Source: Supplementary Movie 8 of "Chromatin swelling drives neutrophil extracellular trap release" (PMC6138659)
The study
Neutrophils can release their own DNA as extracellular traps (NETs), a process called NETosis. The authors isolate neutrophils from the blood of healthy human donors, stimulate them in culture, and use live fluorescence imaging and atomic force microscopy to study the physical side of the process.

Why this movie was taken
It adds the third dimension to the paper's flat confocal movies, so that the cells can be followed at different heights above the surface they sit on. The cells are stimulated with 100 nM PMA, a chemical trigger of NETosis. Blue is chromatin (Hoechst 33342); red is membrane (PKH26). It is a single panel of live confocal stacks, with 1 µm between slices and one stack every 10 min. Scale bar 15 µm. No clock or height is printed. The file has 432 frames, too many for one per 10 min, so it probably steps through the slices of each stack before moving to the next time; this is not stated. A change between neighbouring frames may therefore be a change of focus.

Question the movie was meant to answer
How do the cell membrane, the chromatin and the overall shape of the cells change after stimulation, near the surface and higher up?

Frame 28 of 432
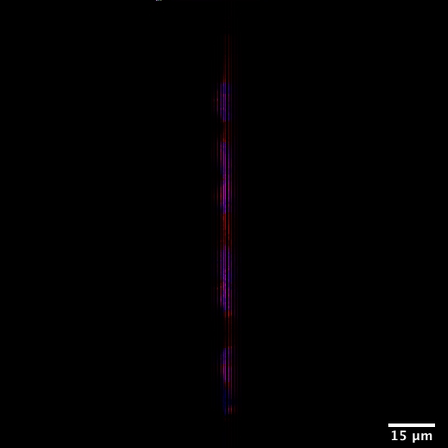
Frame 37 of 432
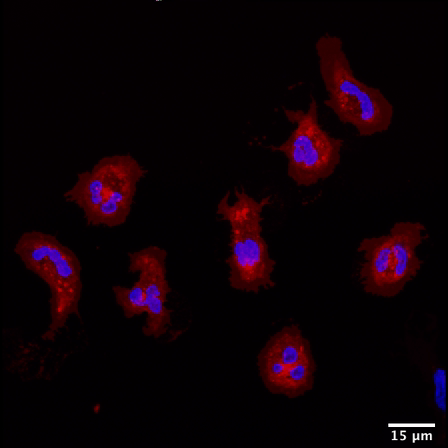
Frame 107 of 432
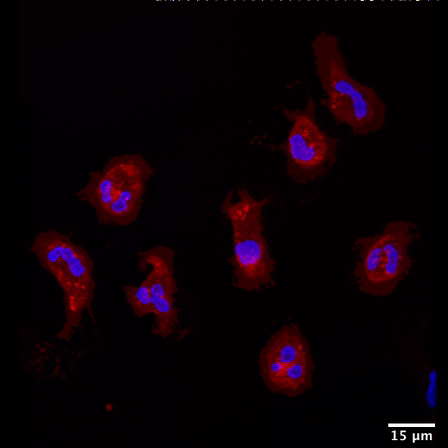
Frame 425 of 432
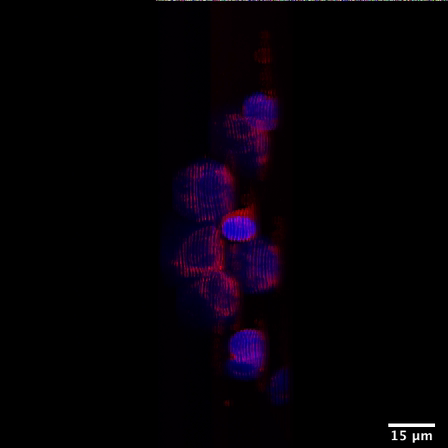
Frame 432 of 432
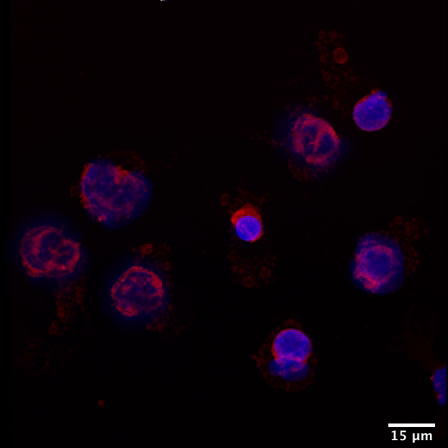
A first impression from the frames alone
One cell becomes motionless with a compact nucleus and a membrane cap while its neighbours decondense. Seen: in the kymograph the central nucleus shifts until about 50 min; from about 60 min (seventh turn) to the end the nucleus and its PKH26 cap repeat almost identically. At frame 432 the nucleus is compact and bright, with no Hoechst halo, and the cap is the most concentrated PKH26 in the field. The cap lies on the side that earlier held the bright PKH26 puncta. Inference: the cell may have died by another route, be arrested before decondensation, or be unable to swell. Loss of all motion suggests more than a delay. It had identical PMA exposure, so the difference is probably cell-intrinsic (age, oxidase capacity, protease content).

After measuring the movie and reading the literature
One PMA-treated neutrophil collapses without swelling its chromatin
One of eight PMA-stimulated neutrophils fuses its nuclear lobes, sheds membrane and collapses around a small round nucleus that stays nearly unchanged for the last 50 minutes filmed, while the other seven cells swell their chromatin at least 2.7-fold.

Whether the picked cell is dead or merely slow cannot be settled: the film stops about 130 min after PMA and has no viability dye. What can be checked is the hold itself, in one of eight cells.

Neutrophils given PMA normally fuse their nuclear lobes, round up, fill with swollen chromatin and burst. The movie shows twelve rotating projections, one per 10-min stack, from about 20 to 130 min if matched to Supplementary Fig. 4a. I compared the same view in each turn. The central cell begins like the others: lobes fuse into a disc by turn 5 and membrane vesicles stay on the substrate. Between turns 6 and 7 its body collapses from 134 to 98 um2 and nuclear Hoechst jumps. Its nucleus then stays at 62-68 um2 and moves at most 0.25 um per turn. It ends at about 1.3 times its own minimum at every threshold tried; the other seven end at 2.7 to 6.3 times. The stillness is not copied frames.

Several results weaken the original argument. The nucleus enlarged by about 25% and dimmed at turn 6, so swelling may have begun. Swollen neighbours are almost as still. The right-hand cell shows the same compact, capped state and then swells to 154 um2 within ten minutes. In Movie 1 one of six cells waits about 36 min with a round compact nucleus, then opens in one 2-min frame. So the central cell is held at a normal way-station.

The length of the hold is unusual. In Movie 3 none of 49 nuclei was below 1.6 times its minimum at 130 min, and the last left 1.4 times at 120 min. No lasting case appeared in Movies 1, 7, 12 (37 C) or 17, though Movies 12 and 17 share cells and only Movie 1 has a membrane dye.

My best reading is NETosis arrested near the onset of swelling, about even odds; a slow cell is the main rival at 30%. Light damage needs an illuminated unstimulated control.

The figures opened (1, 2, Supplementary 4) show other cells, and the passages read do not describe this one. Compact, permeable, non-releasing neutrophils are known (PMC5529471), and only 61.5% respond by 3 h in PMC5423591. What remains new is one cell's history from lobe fusion to a lasting collapsed state.

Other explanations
(1) Slow cell that would open after the film: about 30%. For: Movie 1 cell waits about 36 min with a round compact nucleus, body tightening and red concentrating, then opens within one 2-min frame; R resolves; in Movie 3 a nucleus at 103 um2 at 130 min reaches 275 by 210, and every measurable one at least doubles. Against: held at least 50 min; the last Movie 3 nucleus left 1.4x of its minimum at 120 min, 90% by 98 min. That film is widefield and another preparation, so the comparison is not exact. Not excluded.
(2) Light or dye damage: about 10%. For: occurs in the repeatedly scanned 3D film; no illuminated unstimulated 3D control among the files. Against: seven cells in the same field swell; 0 of 6 in confocal Movie 1.
(3) Apoptosis or secondary necrosis: about 8%. For: shrinkage, small bright round nucleus. Against: no nuclear fragmentation; lobe fusion and vesicle shedding match the neighbours. No caspase or annexin signal to test it.
(4) Display or copied-frame artefact: about 2%. Against: residual changes every turn and threshold-independent area ratio.
The reader's cell-intrinsic cause (age, oxidase, proteases) is untestable here; loss of motion as a sign of another death is not supported.

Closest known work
Nearest opened: PMC5529471 (passages). Same: live imaging of neutrophils that become Sytox-permeable with small DNA area (35-68 um2) and never release NETs, about 58% at 240 min with S. aureus toxins. Differs: toxin lysis, DNA dye only, no lobe fusion or membrane shedding before it in the passages read.
PMC5423591 (passages): PMA gives 61.5% NETosis at 3 h, so many cells have not responded; states DNA stays inside in necrosis or apoptosis. Differs: no membrane history of single non-responders in the passages read.
PMC10486724 and PMC10418979: abstracts only; normal stages including nuclear segment fusion and swelling.
PMC7132277 (Thiam 2020): could not be opened, so order of events there is unchecked.
Left as new: one cell followed from lobe fusion through membrane shedding and collapse to a lasting compact nucleus under PMA.

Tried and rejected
Copied frames (rejected). Slices versus time: frames are rotation views, so the same view was compared. Otsu areas miss dim halos, replaced by fixed thresholds. Height of the central cell: neighbours overlap in side view. Hoechst amount after turn 7: clipped. Gain reference from edge object and vesicles: not clean. Movie 3: first run failed on scale, second counted time-stamp digits and the scale bar as nuclei, third still held the scale bar as one track; fixed in a check. Comparing with starting area was replaced by each nucleus's own minimum, since the central cell starts at 83 and dips to 48 um2. Several nuclei in Movies 12 and 17 were lost by tracking; Movie 12 fates were also checked by eye.

